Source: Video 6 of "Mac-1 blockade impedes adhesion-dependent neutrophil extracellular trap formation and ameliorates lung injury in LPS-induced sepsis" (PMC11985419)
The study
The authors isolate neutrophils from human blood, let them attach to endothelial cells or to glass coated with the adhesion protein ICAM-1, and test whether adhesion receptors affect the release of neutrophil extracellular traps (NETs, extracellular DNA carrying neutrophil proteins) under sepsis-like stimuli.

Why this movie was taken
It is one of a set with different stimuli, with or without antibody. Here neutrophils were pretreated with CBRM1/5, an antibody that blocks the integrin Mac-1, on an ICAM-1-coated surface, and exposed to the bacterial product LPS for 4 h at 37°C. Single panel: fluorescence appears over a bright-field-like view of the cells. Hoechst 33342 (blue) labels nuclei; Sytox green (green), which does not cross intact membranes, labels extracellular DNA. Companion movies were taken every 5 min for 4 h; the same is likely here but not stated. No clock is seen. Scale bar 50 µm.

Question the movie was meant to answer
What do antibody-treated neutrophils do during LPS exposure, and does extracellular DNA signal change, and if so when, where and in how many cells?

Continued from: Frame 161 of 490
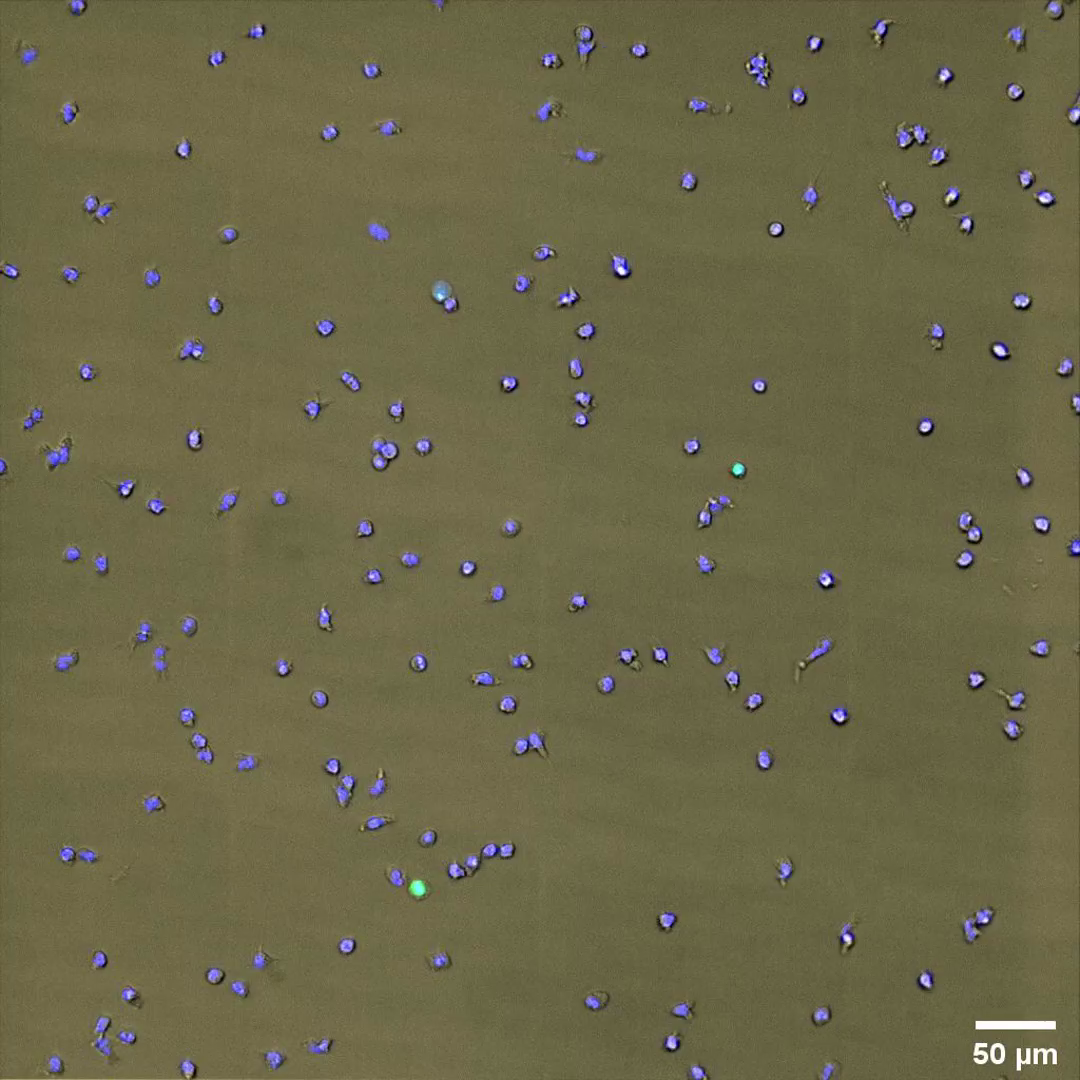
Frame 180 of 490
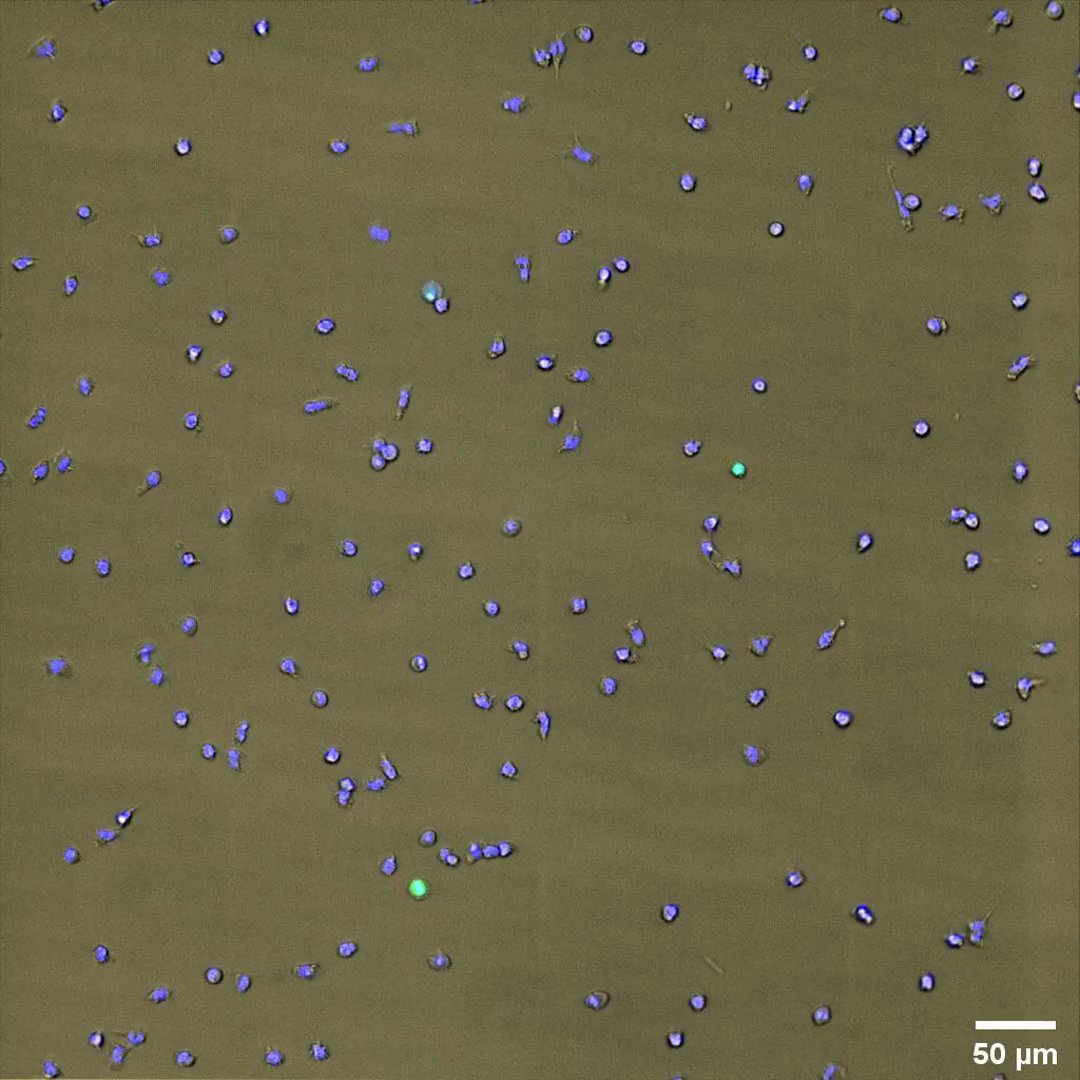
The third dying neutrophil stays contained, and its movement now looks passive. At a likely 85 min, it and its intact partner have shifted together by about 6 µm in the same direction, so the partner is probably pushing or towing it. This favours jostling over the residual crawling considered earlier. Its broad, rounded nucleus keeps its weak Sytox-like tint without spreading beyond the cell, so swelling has not become visible NET release.

No further neutrophil has clearly become permeable. The two compact Sytox-positive cells are unchanged, and the visitor beside the larger one has moved off, again arguing against engulfment.

Intact neutrophils keep remodelling their adhesions: the central string has rearranged, and three upper-right cells have drawn into a tight group. Nearby, an elongated cell has stretched a tail to roughly 40 µm. Another has lost its old tail and now bears a process on the opposite side, perhaps a reversal of polarity. The tight trio and several round cells remain nearly still.

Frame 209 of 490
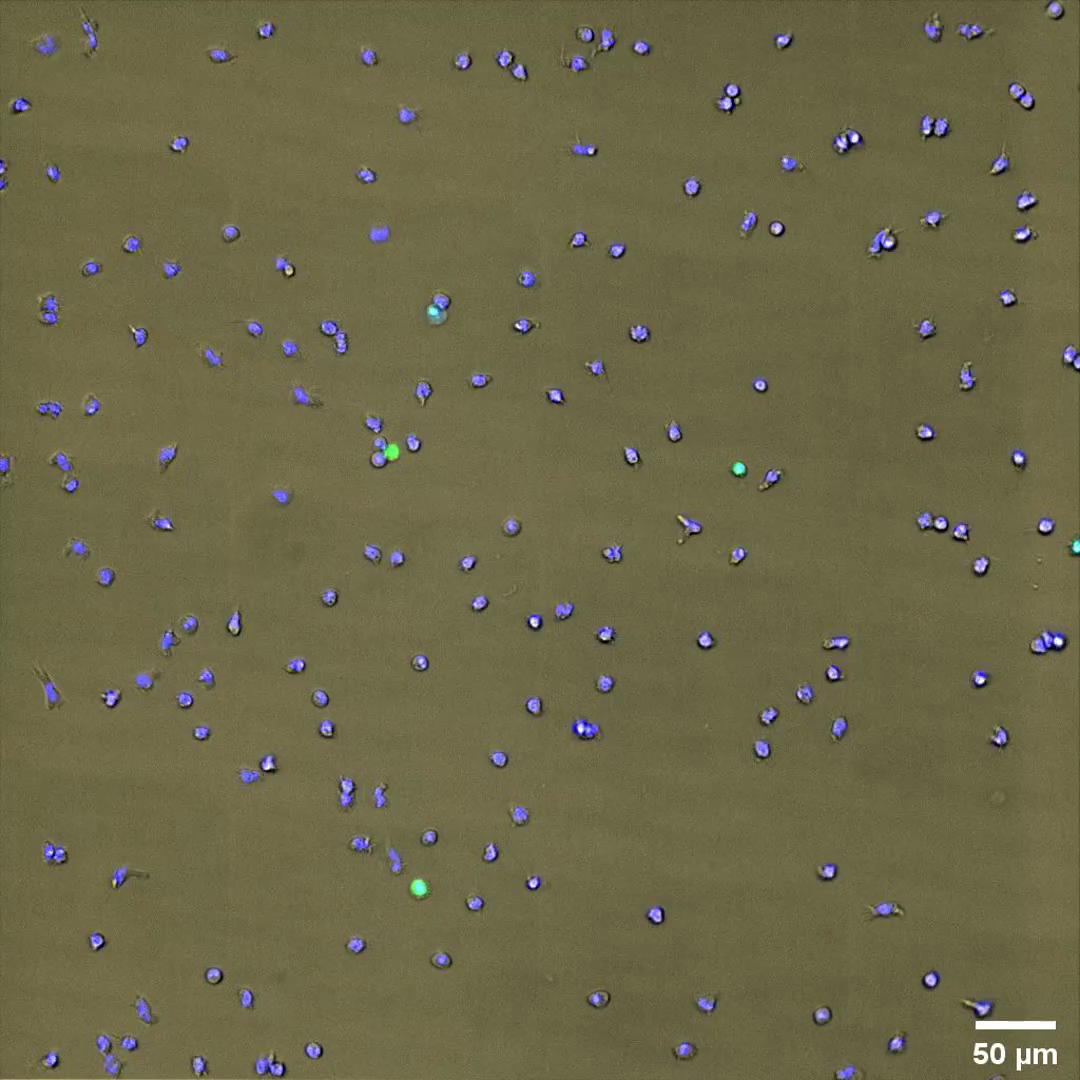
Two more neutrophils have lost their membrane barrier by a likely 100 min, bringing the total to five among well over a hundred. One belonged to the tight, nearly still trio. Its nuclear signal first turned broad and pale with a faint Sytox tint; by the next likely 5 min update Sytox was bright across most of the cell. Chromatin swelling before sudden leakage fits NET-like lysis better than the first two deaths did, but necrotic swelling remains possible: the DNA stays cell-sized, then looks slightly smaller. Its trio partners remain Sytox-negative, and two crawling neighbours have come close, perhaps attracted. The other new permeable nucleus, cut by the field edge, is compact.

The third dying neutrophil now concentrates Sytox in a small, off-centre spot within a pale body. That weakens the idea of progressive decondensation there. It and its partner have shifted again and swapped sides, supporting jostling.

Most neutrophils still crawl and regroup, so death remains sporadic under Mac-1 blockade.

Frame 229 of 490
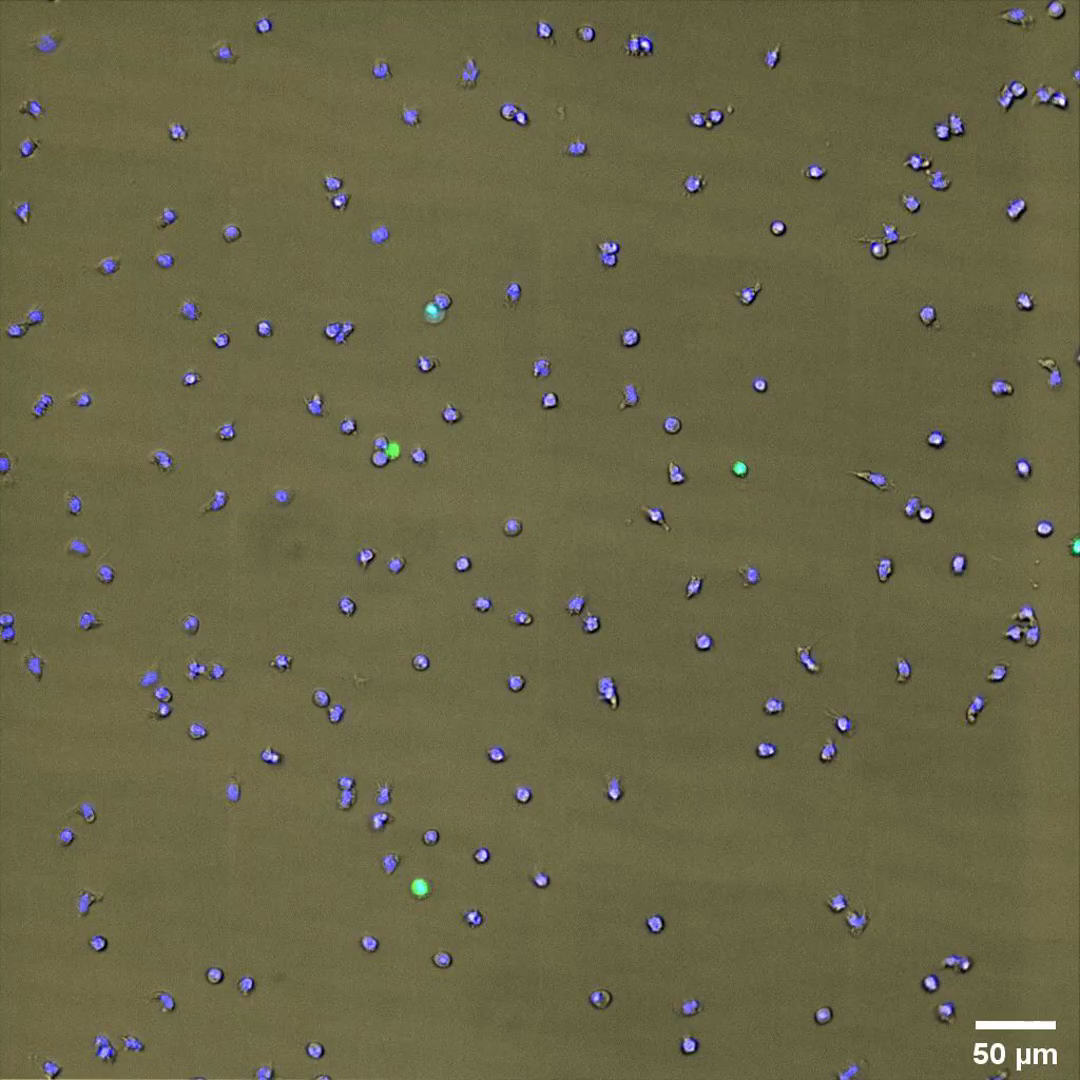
The response has plateaued for now: no further neutrophil has become permeable by a likely 110 min, and the five Sytox-positive cells stay where they died. The trio member that leaked suddenly is the most informative. Its DNA remains a compact, cell-sized body with smooth edges, without a halo or strands about 10 min later, so this now looks more like contained lytic death than an expanding NET. Its trio partners remain Sytox-negative. Of the two crawling neighbours, one has moved away and the other lingers close by, so the suggested attraction was at most weak and no swarm has formed.

In the third dying cell, the Sytox signal again fills more of the pale body than the off-centre spot did, but stays within it.

Intact neutrophils continue to crawl and regroup. In the upper right, one now extends thin processes to both sides beside a round cell that has changed position relative to it, probably pushed. Substrate grip and cytoskeletal activity therefore persist despite CBRM1/5.

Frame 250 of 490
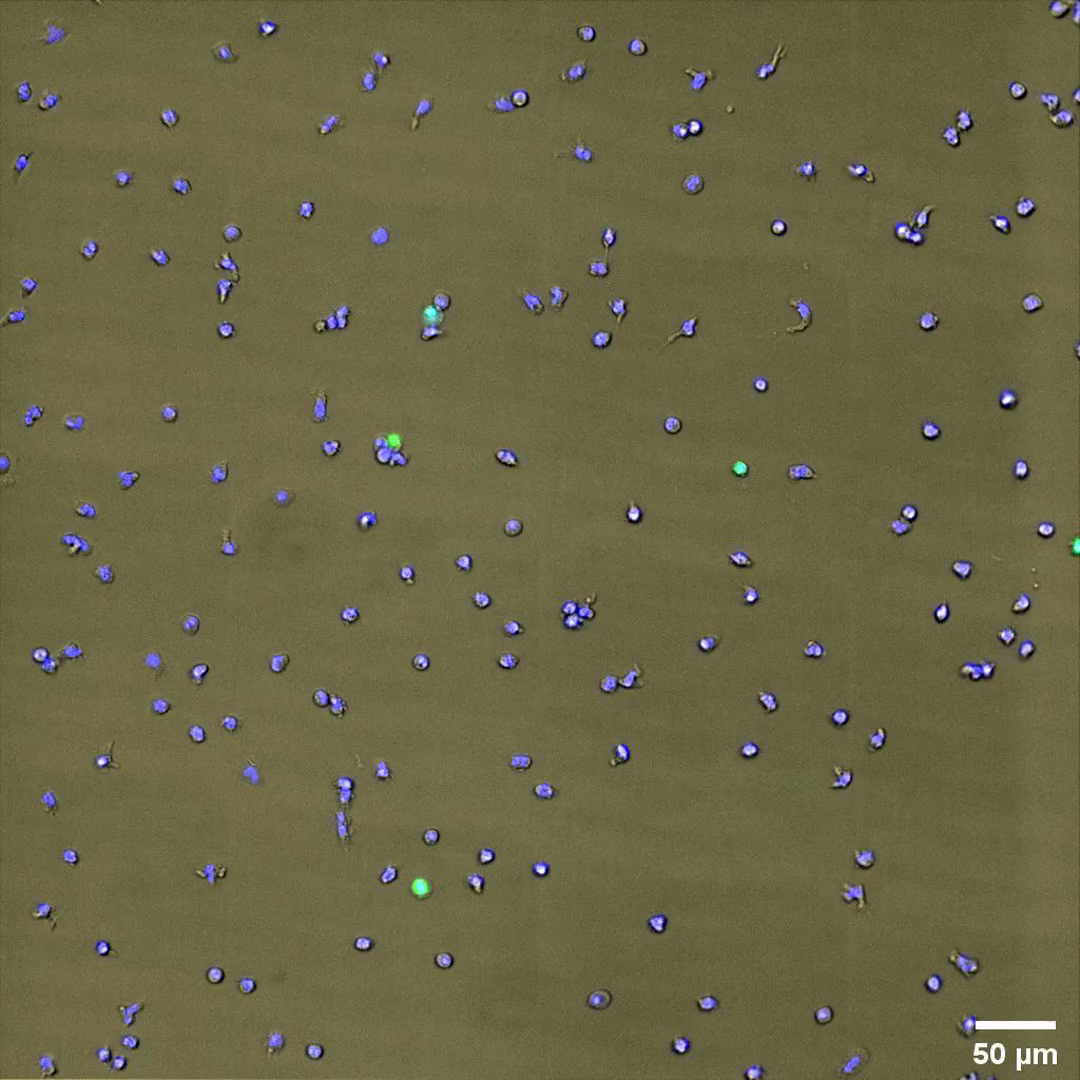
Intact neutrophils keep crawling and meeting one another, and at a likely 120 min the membrane-permeable cells still number five. Close to the middle of the field, a pair has become a tight group of three within one likely 5 min update. All three are Sytox-negative and no dead cell is nearby, so clustering here does not require DNA release; chance contact or weak local signalling could explain it. Elsewhere a thin Sytox-negative thread joins two cells, probably another membrane tether.

The neighbour lingering near the former trio has now crawled against its intact members. As it arrived, the Sytox-positive body shifted by roughly 5 µm without smearing or trailing DNA, so it was probably pushed as a cohesive corpse, further weakening a NET reading. Another crawling cell has touched the third dying cell, whose Sytox signal remains contained. Both contacts are new, but single visitors are not a swarm, and no engulfment is visible.

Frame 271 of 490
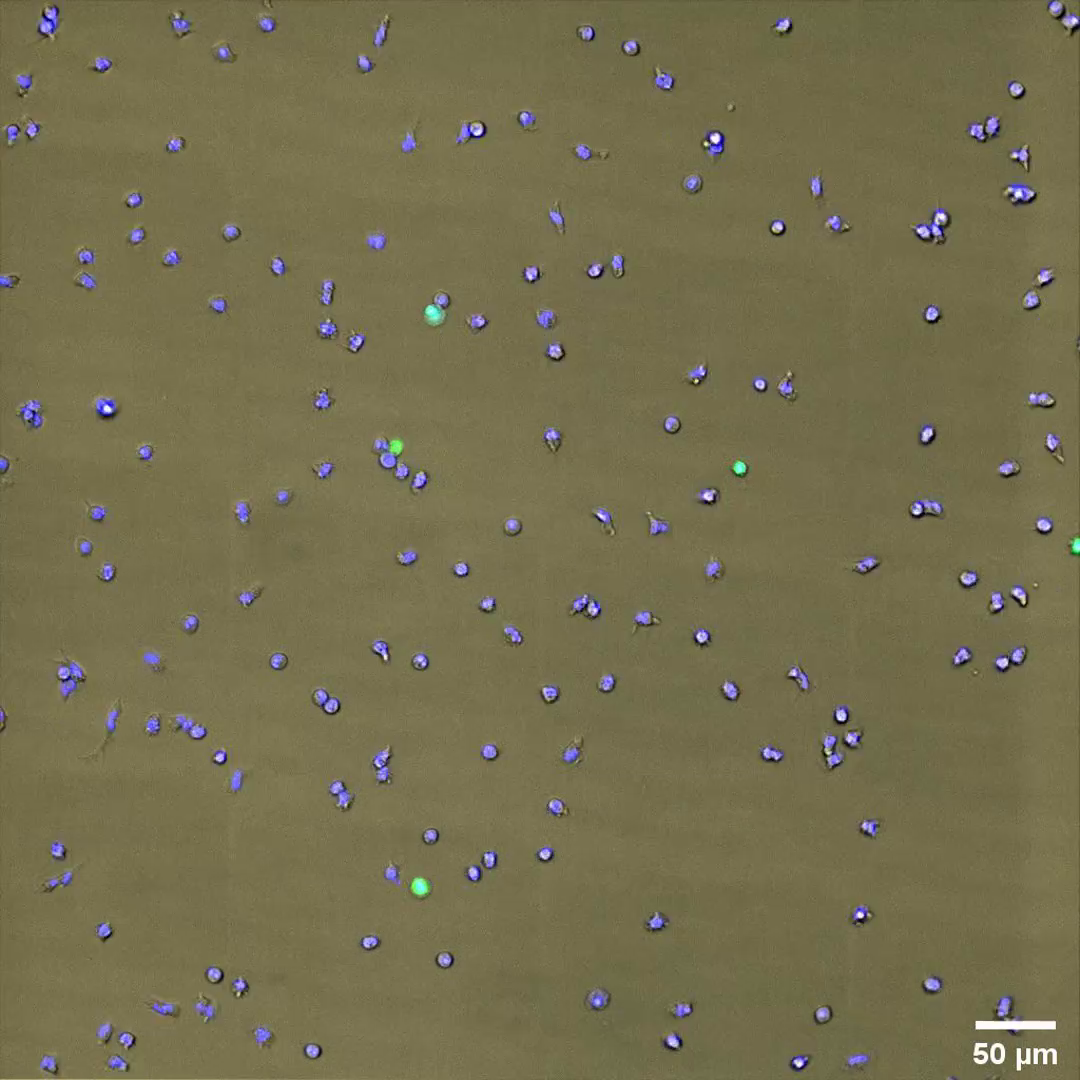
Membrane integrity is holding across the population: at a likely 135 min the Sytox-positive neutrophils still number five. Most other cells keep crawling, but the population is slowing. About three in ten now stay within 2.5 µm over a likely 5 min update, up from a little over two in ten during the first hour, so round cells are parking more often. The tight group of three near the middle stayed together for one update, then broke up, leaving a pair, while a loose group of four formed toward the lower right. Such contacts are therefore transient and reversible, which favours chance meetings over sustained swarming.

The visitor left the third dying cell at the next update. That cell's dim Sytox signal now spans a smooth, round body with a brighter patch inside, so its contents may have swollen or leaked further, but no DNA escapes.

At the former trio, a second crawler joined to make a short chain, and both visitors have begun to separate from it. The Sytox-positive body moved against its partners and back without trailing strands, again behaving as a cohesive corpse. One intact partner has a broad, pale Hoechst signal, possibly early swelling, but remains Sytox-negative.

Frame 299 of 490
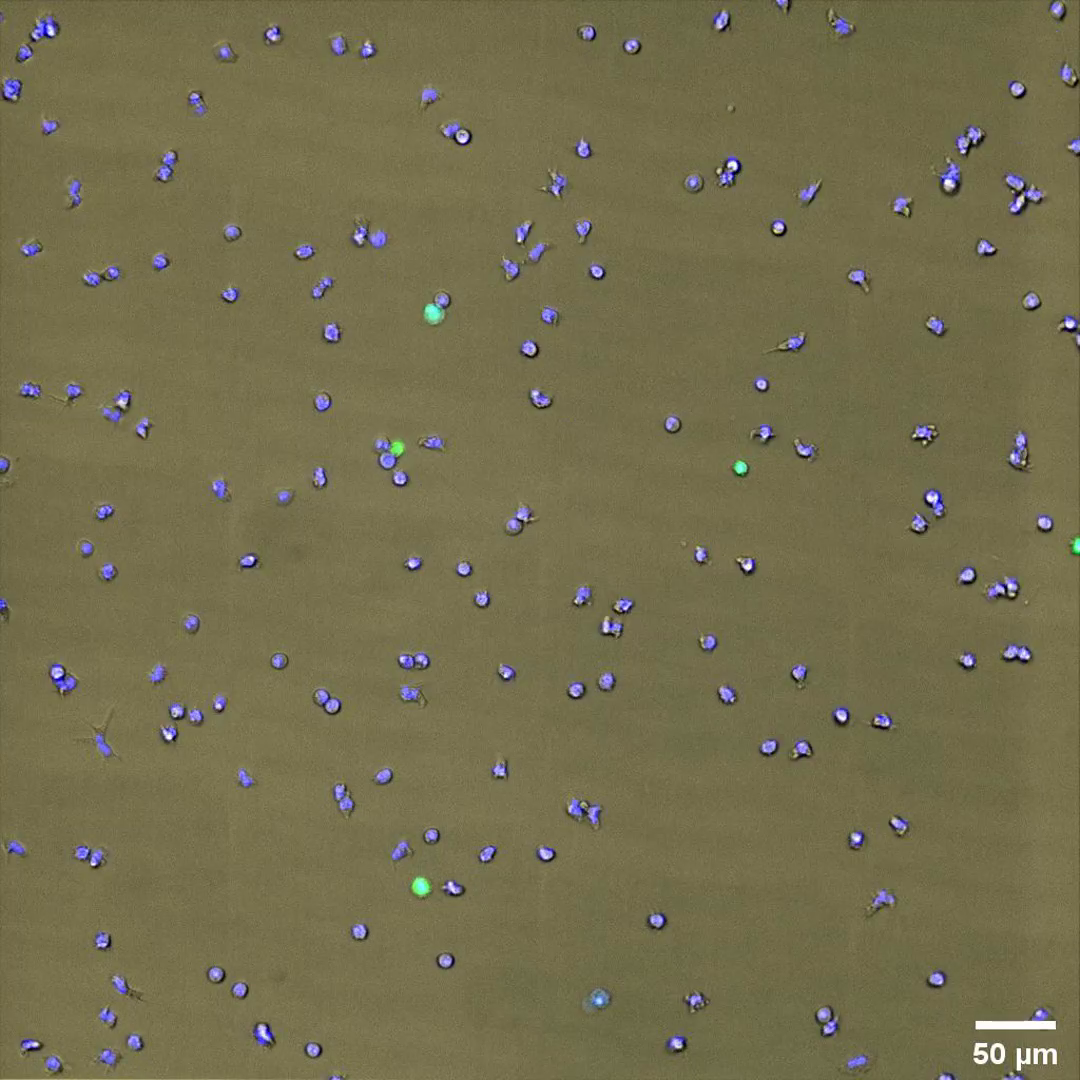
A sixth neutrophil, low in the field, is losing its membrane barrier by a likely 145 min, and it is the first whose contents are not neatly contained. It was stationary and round, with a bright nuclear core inside a wider body now hazy with Hoechst. At a likely 140 min a faint, smooth blister bulged from one side of the cell, before any clear Sytox signal; 5 min later core and blister both took on a weak Sytox tint. The membrane has probably ballooned at a weak point and begun to leak, perhaps with loosened chromatin entering the bulge. That makes it a candidate early NET, but ballooning in another lytic death would look the same. Whether DNA fills the blister will help decide.

The five earlier Sytox-positive cells stay contained. A crawling neutrophil touched the smaller isolated one and was off it by the next likely 5 min update, again without engulfment. At the former trio, one visitor has moved away and one remains close, while the intact partners, including the broad pale one, stay Sytox-negative.

Elsewhere crawling continues: the long-tailed cell at lower left now bears several processes, probably re-anchoring in new directions.

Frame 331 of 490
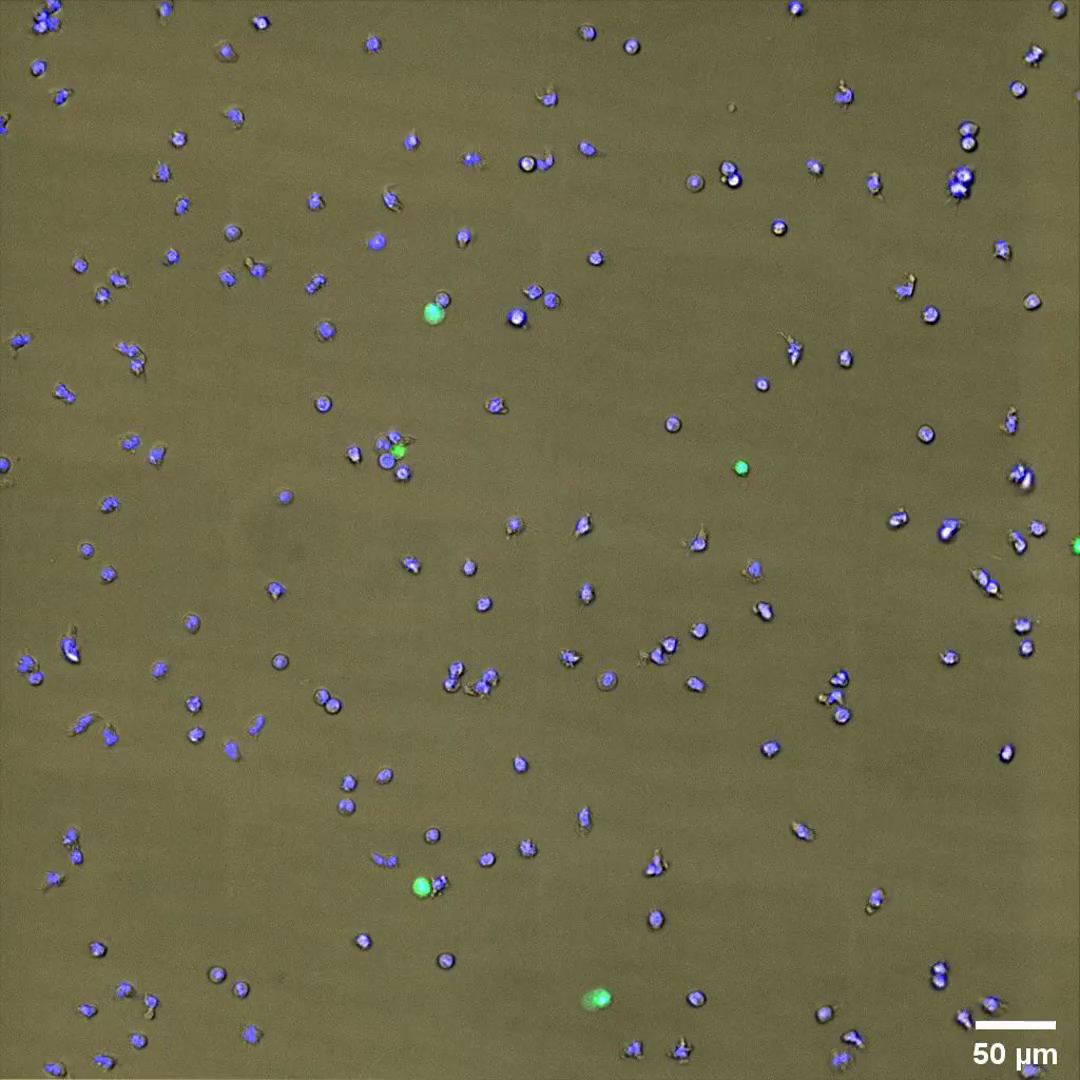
The sixth neutrophil has gone from a slow leak to the first credible NET-like release in this field. Its Sytox signal rose stepwise from a weak tint at a likely 145 min to a bright plateau by about 160-165 min. The blister seen earlier is now a smooth Sytox-positive lobe beside a brighter core; the bright part is about 13 µm long and its faint edge reaches about 20 µm. Loosened chromatin has probably spilled through one weak point into the bulge. One-sided rupture after chromatin swelling is known from PMA-driven NET formation (PMC6138659). A ruptured, ballooning cell could look similar. The lack of long strands does not settle it, because released DNA in the companion PMA movies also appears mostly as rounded discs and clouds. No neighbour touches the cell, so pushing or pulling is unlikely to explain the lobe.

The five earlier Sytox-positive cells remain contained, and no seventh appears. One crawler touched the small isolated corpse and then left; another, covered in knobbly protrusions, now presses against the larger one, and visitors have returned beside the former trio. These contacts remain few, with no visible engulfment. Most neutrophils still crawl and regroup, so even if this is a NET, it is a rare event under Mac-1 blockade.

